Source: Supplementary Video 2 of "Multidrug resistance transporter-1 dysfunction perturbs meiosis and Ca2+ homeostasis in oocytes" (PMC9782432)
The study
The authors compare oocytes from wild-type CF-1 mice and from Mdr1 mutants, which carry a viral insertion in Mdr1a that causes loss of function of the transporter, and examine several measures of oocyte quality.

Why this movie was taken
It is part of the live imaging of meiotic maturation. Oocytes were collected at the germinal vesicle stage, held in prophase arrest with milrinone, then released into medium without it and filmed at 37°C. Time 0 is about 30 min after the dishes were moved to the microscope. Images appear to be transmitted light with no fluorescent marker; one oocyte is centred, with parts of neighbours at the edges. Frames are 30 min apart; the clock (h:min) runs from 00:00 to 18:00. Scale bar 20 µm.

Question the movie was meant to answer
What does an Mdr1 mutant oocyte do after release from arrest, when, and what does it look like at the end?

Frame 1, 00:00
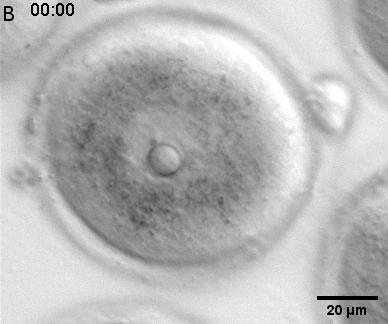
This is a fully grown mouse oocyte still in prophase I. Its germinal vesicle is intact: a single round nucleolus about 10 µm across, with a small body against its edge, sits in a smoother, granule-poor area that is probably the nucleoplasm, though the nuclear envelope itself is hard to trace. Organelle-rich, granular cytoplasm surrounds it, and the zona pellucida encloses the cell. No polar body is visible in the perivitelline space; the rounded cell stuck outside the zona is probably a leftover cumulus cell.

From other work, high cAMP maintains this arrest through PKA, which keeps CDK1–cyclin B inactive. Milrinone preserves cAMP by blocking the phosphodiesterase PDE3A. Once it is washed out, cAMP falls and CDK1 activates, dismantling the nuclear envelope and nucleolus. A spindle then assembles, moves to the cortex and drives a very unequal division that yields a small polar body and an egg arrested at metaphase II.

This oocyte lacks functional MDR-1, an ATP-driven efflux transporter, so the film asks whether that programme still runs, and on what schedule. Inhibitor release has begun, but the visible nucleolus shows that CDK1 activity has not yet brought about germinal vesicle breakdown. Nothing here looks abnormal, and transmitted light cannot report transporter activity.

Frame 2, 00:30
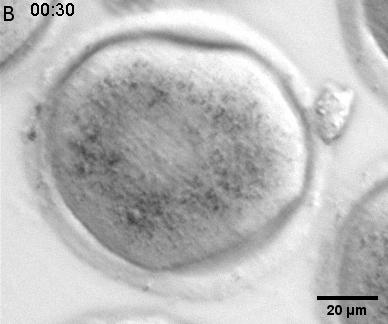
The oocyte has probably undergone germinal vesicle breakdown, the first visible sign that it has left prophase arrest. The nucleolus, sharp at 00:00, is gone, leaving a smooth, granule-poor zone near the cell centre. That zone is probably former nucleoplasm that organelles have not yet invaded. The focal plane also shifted, as the sharper cell edge shows, so the nucleolus could simply be out of view; its continued absence in later frames would settle this.

If breakdown is real, cAMP has fallen far enough for CDK1–cyclin B to activate, phosphorylate lamins and nuclear pore proteins, and disperse the nucleolus. It would have taken about an hour from the move to the microscope, within the usual range for mouse oocytes, so loss of MDR-1 has not obviously delayed resumption.

The oocyte outline is now less round, with a shallow dip and a blunt corner. This may reflect actomyosin remodelling at the cortex, but a different optical section could contribute.

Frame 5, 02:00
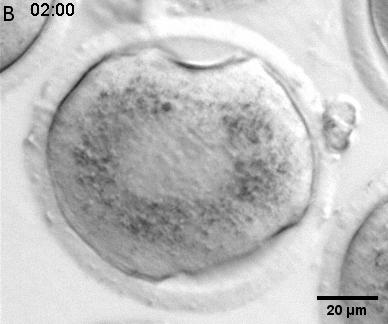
The oocyte has resumed meiosis and is probably starting to build its first spindle. The nucleolus stays absent even as focus sharpens, which strongly supports germinal vesicle breakdown by 00:30. Rather than filling with organelles, the central clear zone widens to roughly 30 µm while granules form a more distinct ring around it, with some compact clumps. This corrects my idea of former nucleoplasm awaiting invasion: something probably keeps large organelles out. In other mouse oocytes, microtubules gather around the chromosomes after breakdown and mitochondria cluster around the forming spindle; neither is resolved here, and focus may exaggerate the widening.

The shallow cortical dip progressively deepens, becoming a sharply curved pocket by 02:00, so it is a real shape change. The membrane is withdrawing locally from the zona while its shoulders remain close to it, perhaps through uneven cortical tension, residual attachments or fluid entering the perivitelline space. The pocket is granule-free space, not a polar body.

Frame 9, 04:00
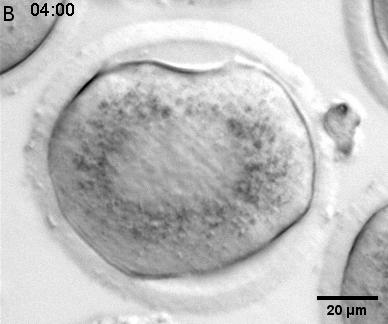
The oocyte is still in meiosis I, probably assembling its first spindle in the cell centre, with no sign of migration to the cortex. The granule-poor zone stays central and similar in size, while granules fill in its sparse side beneath the pocket, making the surrounding ring more continuous. This persistence supports sustained exclusion of large organelles, though the spindle itself is not resolved; the diagonal streaks also cross peripheral cytoplasm, so they cannot be read as spindle fibres. In other mouse oocytes, spindle assembly takes several hours, so this pause is expected.

The cortex changes more. The pocket becomes a shallow dip because one shoulder gradually withdraws from the zona and rounds off, while the pocket floor barely moves. The other shoulder remains angular, and the opposite margin smooths. This favours residual attachments releasing one by one, letting cortical tension round the cell and widen the perivitelline space, although fluid entry could contribute. No polar body has formed.

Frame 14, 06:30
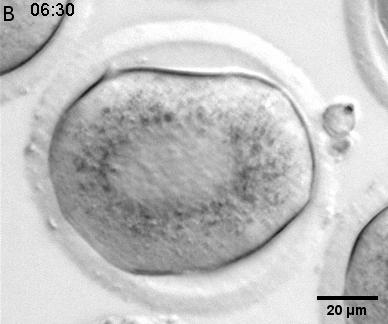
The oocyte is still in meiosis I, about six hours after the likely germinal vesicle breakdown, with no visible spindle migration or polar body. Its clear zone stays near the cell centre as an oval roughly 40 by 25 µm, while surrounding granules close in slightly from the dipped side and sharpen its boundary. Large organelles therefore remain excluded, probably around a maturing spindle, though the spindle is unresolved and could have shifted within the zone. In other mouse oocytes the spindle migrates about 4–7 hours after breakdown, and most have reached the cortex by 6 hours (PMC6168559), so this central position could mean late or failing migration. It is not abnormal in itself here, because the study's wild-type oocyte also still holds its spindle-shaped clear zone near the centre at this time.

The cortex keeps relaxing toward a smoother outline. The angular shoulder's cusp shifts away from the dip along the zona and disappears by 05:30; both shoulders sink, leaving an almost flat margin and a wider perivitelline space. This fits a residual contact peeling away under cortical tension, while a sharp corner on the other side probably remains tethered. The flattening leaves the oocyte oval, about 87 by 68 µm, with the clear zone lying along its long axis.

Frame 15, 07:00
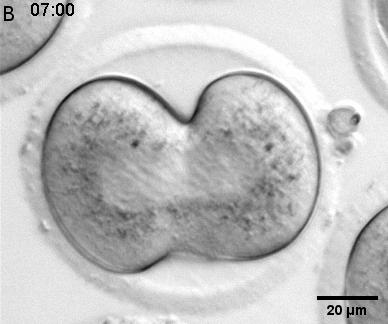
The oocyte has entered cytokinesis, and it is cutting itself near the middle instead of pinching off a small cap at the cortex. Within 30 minutes a sharp furrow about 15 µm deep has entered from the previously flattened margin, while a shallower one forms opposite. The remaining bridge is about 40 µm across, between lobes of similar size. Both lobes are rounded and the angular corners have gone, as expected if cortical tension has freed the last contacts with the zona.

This implies that APC/C activity has triggered anaphase I, with a RhoA-driven actomyosin ring contracting around the spindle midzone, though no chromosomes are visible. The furrow crosses the central clear zone and the oocyte's long axis, so the spindle probably had not reached the cortex. In other mouse oocytes, the fall in CDK1 at anaphase gives the spindle a second, actin-driven push into the cortex that can rescue a late migration (PMC6168559); here that push probably failed as well. Division also comes early beside the study's wild-type oocyte, which is still undivided at this time, so anaphase may have begun before the spindle could move. The furrow could still regress or shift, so the final division is undecided.

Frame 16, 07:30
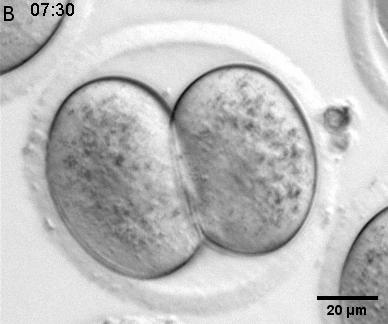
The oocyte has carried its first meiotic cleavage through almost to completion, splitting into two cells of nearly equal size, about 54 and 46% of the total area in this plane. The broad bridge seen at 07:00 is now crossed by thin parallel lines running from notch to notch, probably the two new membranes pressed together. The distance between the notches hardly changed, at about 40 µm, so the ring probably closed across the middle and the daughters then flattened against each other. The division plane meanwhile swung by about 20°, mainly because the notch on the shallow side moved some 11 µm, as if the pair twisted inside the zona or that weaker side of the furrow advanced obliquely. A narrow midbody bridge could persist out of focus, so abscission is not proven.

The single central clear zone is gone. Granules now occupy the middle of one daughter, while in the other they lie mostly away from the interface, as expected if the spindle that probably excluded them has been partitioned.

This resembles a two-cell embryo, but is most simply an oversized first polar body: the egg has given up nearly half its cytoplasm. Division about seven hours after breakdown is at the early edge of the 7–9 hours reported elsewhere (PMC6168559), so the cycle ran on; asymmetry failed. One oocyte cannot show that MDR-1 loss caused this.

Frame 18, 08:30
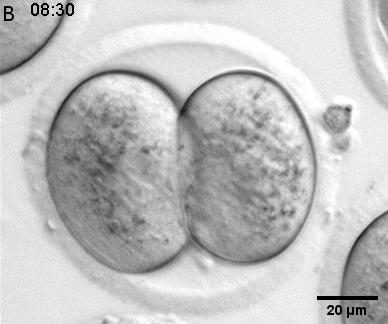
Both daughters have kept their separate outlines for an hour, so the equal cleavage is holding and the furrow shows no sign of regressing. The interface stays about 40 µm long between equally sharp notches, while the pair turns slightly inside the zona until the two cells sit level. A pale lens has widened along the interface; it contains a few granules, so it is probably one daughter's edge overlapping the other on a tilted contact face rather than fluid between them.

The cytoplasm is also reorganising. In the daughter whose middle was granular at 07:30, granules have drawn into an arc, leaving a smoother patch toward the interface. The other daughter still has its granules mostly on the far side, so both now have granule-poor areas facing the interface. In other mouse oocytes, CDK1 activity rises again soon after anaphase I and a second spindle forms without an interphase nucleus. A spindle excluding organelles could explain the new patch, but spindle remnants or a change of focus could too. No nucleus is visible in either cell.

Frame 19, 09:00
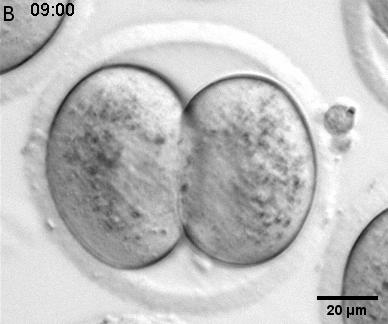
The two daughters remain separate, and each is settling into the same layout, with a granule-poor area against the shared interface and granules gathered behind it. In the daughter whose patch appeared at 08:30, the granule arc is now more distinct around a clearing roughly 25 µm across, while its partner keeps its granules mainly on the far side. Persistence makes a momentary focus effect less likely and modestly favours sustained organelle exclusion in both cells, probably around remnants of the divided spindle or newly forming second spindles. The faint streaks are not proof of microtubules, and neither cell shows a nucleus.

The pair turns slightly within the zona, one cell rising as the other sinks, and the interface shortens only marginally. The pale lens loses its sharp edge during this turn, which fits overlapping cell edges on a tilted contact better than a stable fluid pocket. The furrow shows no regression, so the near-equal cleavage still holds.

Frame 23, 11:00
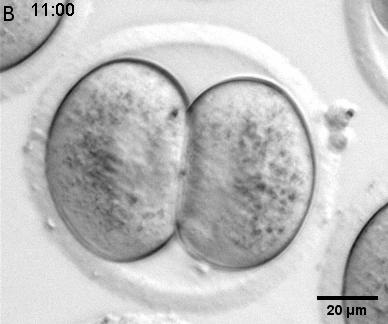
The two daughters have entered a quiet phase. Over two hours neither divides again, fragments or shows a nucleus, and the interface stays about 40 µm long. Both keep their granules on the far side and a granule-poor area facing the partner, so the mirrored layout is stable. That makes transient anaphase debris less likely and fits second spindles, or persistent spindle remnants, holding organelles away. In other mouse eggs, CDK1 stays high at metaphase II through Emi2 inhibiting APC/C; a similar arrest in one or both cells is plausible but unproven.

The pair keeps turning slowly inside the zona, tilting the interface, whose edge becomes a cleaner, nearly straight line. This supports overlapping edges as the source of the earlier pale lens, and suggests similar tension in the two cells. In one daughter, a dark granule drifts steadily about 10 µm toward a furrow notch, farther than the cell itself moves, so its cytoplasm is probably flowing slowly or the cell is rolling.

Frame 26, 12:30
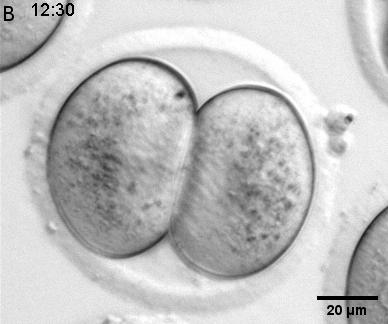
The two daughters remain in the quiet phase, now more than five hours after cleavage, with no further division, fragmentation or visible nucleus. Their interface stays about 40 µm long and each still has its granule-poor area facing the partner. That persistence is compatible with a metaphase II-like arrest in one or both cells, but no spindle or chromosomes are resolved, so a stalled cell without a working spindle would look the same.

The pair keeps turning as one daughter sinks and the interface tilts further. In the other, the dark granule passes the notch and continues beneath the free cortex, covering about 7 µm and slowing toward 12:30, so the notch was not its destination. Granules near that daughter's interface shift about 4 µm the same way while those on its far side barely move. This coherent, uneven motion fits slow cytoplasmic flow or the cell rolling against its neighbour better than transport of a single granule.

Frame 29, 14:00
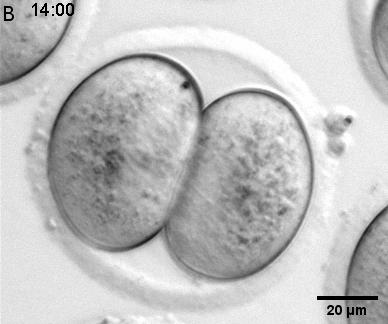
The two daughters remain in their quiet phase, with no new cleavage, fragmentation or visible nucleus more than six hours after dividing. The interface stays about 40 µm long as the pair slowly turns another 5° or so: one daughter rises by 1–2 µm while the other barely sinks. Such stability without new nuclei still fits a metaphase II-like state, but without visible chromosomes a failed or stalled cell remains possible.

Inside, motion is fading. The dark granule travels only about 3.5 µm farther along the free cortex, about half its previous speed, and roughly half of that is the cell's own displacement; the granules near that daughter's interface mostly ride along with the cell. The earlier relative flow or rolling has therefore weakened. Granules on that daughter's far side gather gradually into a denser central clump, perhaps organelles aggregating, though focus could sharpen this. Granule-poor areas still face the interface in both cells, about as clear as at 12:30, so whatever keeps organelles back still acts; faint streaks now cross one of them.

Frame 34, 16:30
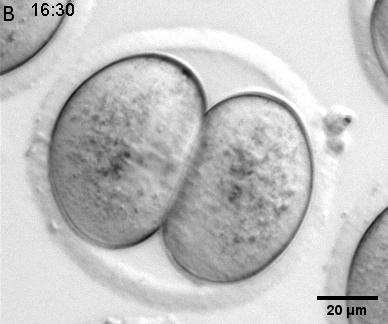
The two daughters stay arrested or stalled, with no new cleavage, fragmentation or visible nucleus nine hours after dividing. Their interface remains about 40 µm long and tilts roughly 3–4° further, so the near-equal division looks stable. A metaphase II-like state still fits, but so does failure to progress.

The interior keeps rearranging slowly. In one daughter, the dark granule travels another 4–5 µm until it meets the free cortex, while the cell shifts only about 1 µm. At just under 2 µm per hour this is no faster than before, so a weak residual flow or rolling persists. That daughter's granule clump breaks into tighter clusters, with streaks running from it toward the interface. These may be aligned organelles, but microtubules are not resolved.

Both cells' granule clusters now creep toward the shared interface by about 2–3 µm, while granules on their far sides move only about 1 µm, so the clear areas narrow from behind in mirror image. If those areas held spindles, organelle exclusion may be weakening in both cells or the spindles moving; the two cells rolling against each other could also explain it.

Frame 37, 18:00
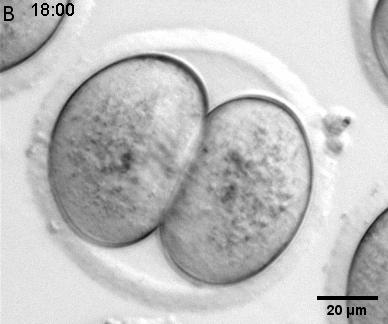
The two daughters end the recording as a stable, near-equal pair, almost eleven hours after cleavage, with no new division, fragmentation or visible nucleus. Their interface remains about 40 µm long and tilts only about 2° more.

Slow internal rearrangement continues. In one daughter, the dark granule flattens against the free cortex and is lost from view by 18:00, probably carried out of the focal plane by continued flow or rolling. That cell's clump becomes more compact, while the streaks toward the interface break into patchier granular bands. In both cells the dark clusters drift another 1–2 µm toward the interface, so the mirrored clear areas are now weak evidence for lasting spindles.

Overall, this mutant oocyte probably underwent germinal vesicle breakdown by 00:30 and cleaved around 07:00, but extruded no small polar body. The study's wild-type oocyte also lost its nucleolus by 00:30, but divided only around 09:00 and ended as a large egg with one small polar body. Resumption was therefore on time, division came about two hours earlier, and asymmetry failed, probably because the spindle was still central when anaphase began. Whether either cell reached metaphase II, or segregated chromosomes correctly, is unresolved, and one oocyte of each kind cannot tie this failure to MDR-1 loss.

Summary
A fully grown mouse oocyte waits in prophase I while cAMP keeps CDK1–cyclin B inactive. From other work, removing milrinone lowers cAMP, CDK1 activates, the germinal vesicle breaks down, and a spindle forms and moves to the cortex to give a small polar body. This Mdr1 mutant oocyte began with an intact nucleolus (00:00), which was gone by 00:30 and never returned, so germinal vesicle breakdown is very likely. From 02:00 to 06:30 a central granule-poor zone persisted within a ring of organelles, probably around an unresolved meiosis I spindle. The cortex, dipped and angular, gradually smoothed. By 07:00 opposing furrows cut across that zone, and by 07:30 two nearly equal daughters faced each other along about 40 µm. They stayed separate until 18:00, without further division, clear fragmentation or visible nuclei, while turning slowly inside the zona. Granule-poor areas facing the interface persisted until about 14:00, then narrowed as granules in both cells crept toward the interface.

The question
After release, this oocyte resumes meiosis by 00:30, begins cytokinesis between 06:30 and 07:00, appears divided by 07:30, and ends as a stable near-equal pair rather than an egg with a small polar body. The answer is clear for timing and final form: 00:00–00:30 show nucleolar loss, 06:30–07:30 the cleavage, and 08:30–18:00 its stability. The study's wild-type oocyte also loses its nucleolus by 00:30, keeps a spindle-shaped clear zone near its centre until 08:30, starts to bud at 09:00 and ends with one small polar body. So the mutant resumes on time, divides about two hours earlier, and loses asymmetry. The answer is partial for mechanism: a spindle that was still central at anaphase is the simplest explanation, but spindle, chromosomes and abscission are unresolved, so metaphase II arrest and correct segregation are unknown. One oocyte of each kind cannot show that MDR-1 loss caused the equal division or how often it occurs.

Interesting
1. The mutant and wild-type oocytes both hold a central clear zone at 06:30; the difference is what follows. In other oocytes a CDK1-dependent push after anaphase onset can rescue a late spindle (PMC6168559). Here anaphase may have come too early, or the push failed. Raised cAMP also yields equal divisions with central chromosomes and less active myosin II (PMC3256179), and mdr1a mutant oocytes have disturbed mitochondria (PMC6610133). Confidence is low for any one cause. Image chromosomes, microtubules and F-actin live in many oocytes of both genotypes, and measure cAMP, ATP, phospho-myosin and cyclin B1 loss.

2. The main furrow entered from the margin that had dipped and flattened hours earlier, and cut across the long axis of an oval cell (87 by 68 µm). The dip may have shortened the cell and oriented the spindle, or marked abnormal cortical tension; angular corners that smoothed away suggest attachments to the zona letting go. Coincidence is possible and confidence is low. Remove the zona or measure cortical tension, and ask whether division symmetry changes.

3. Both daughters kept mirrored granule-poor areas for hours, which narrowed together after 14:00. Each might hold a second spindle that deteriorated or moved, though rolling could mimic this. Confidence is low. Stain tubulin, DNA and mitochondria at 09:00 and 18:00, and test whether each daughter responds to activation.

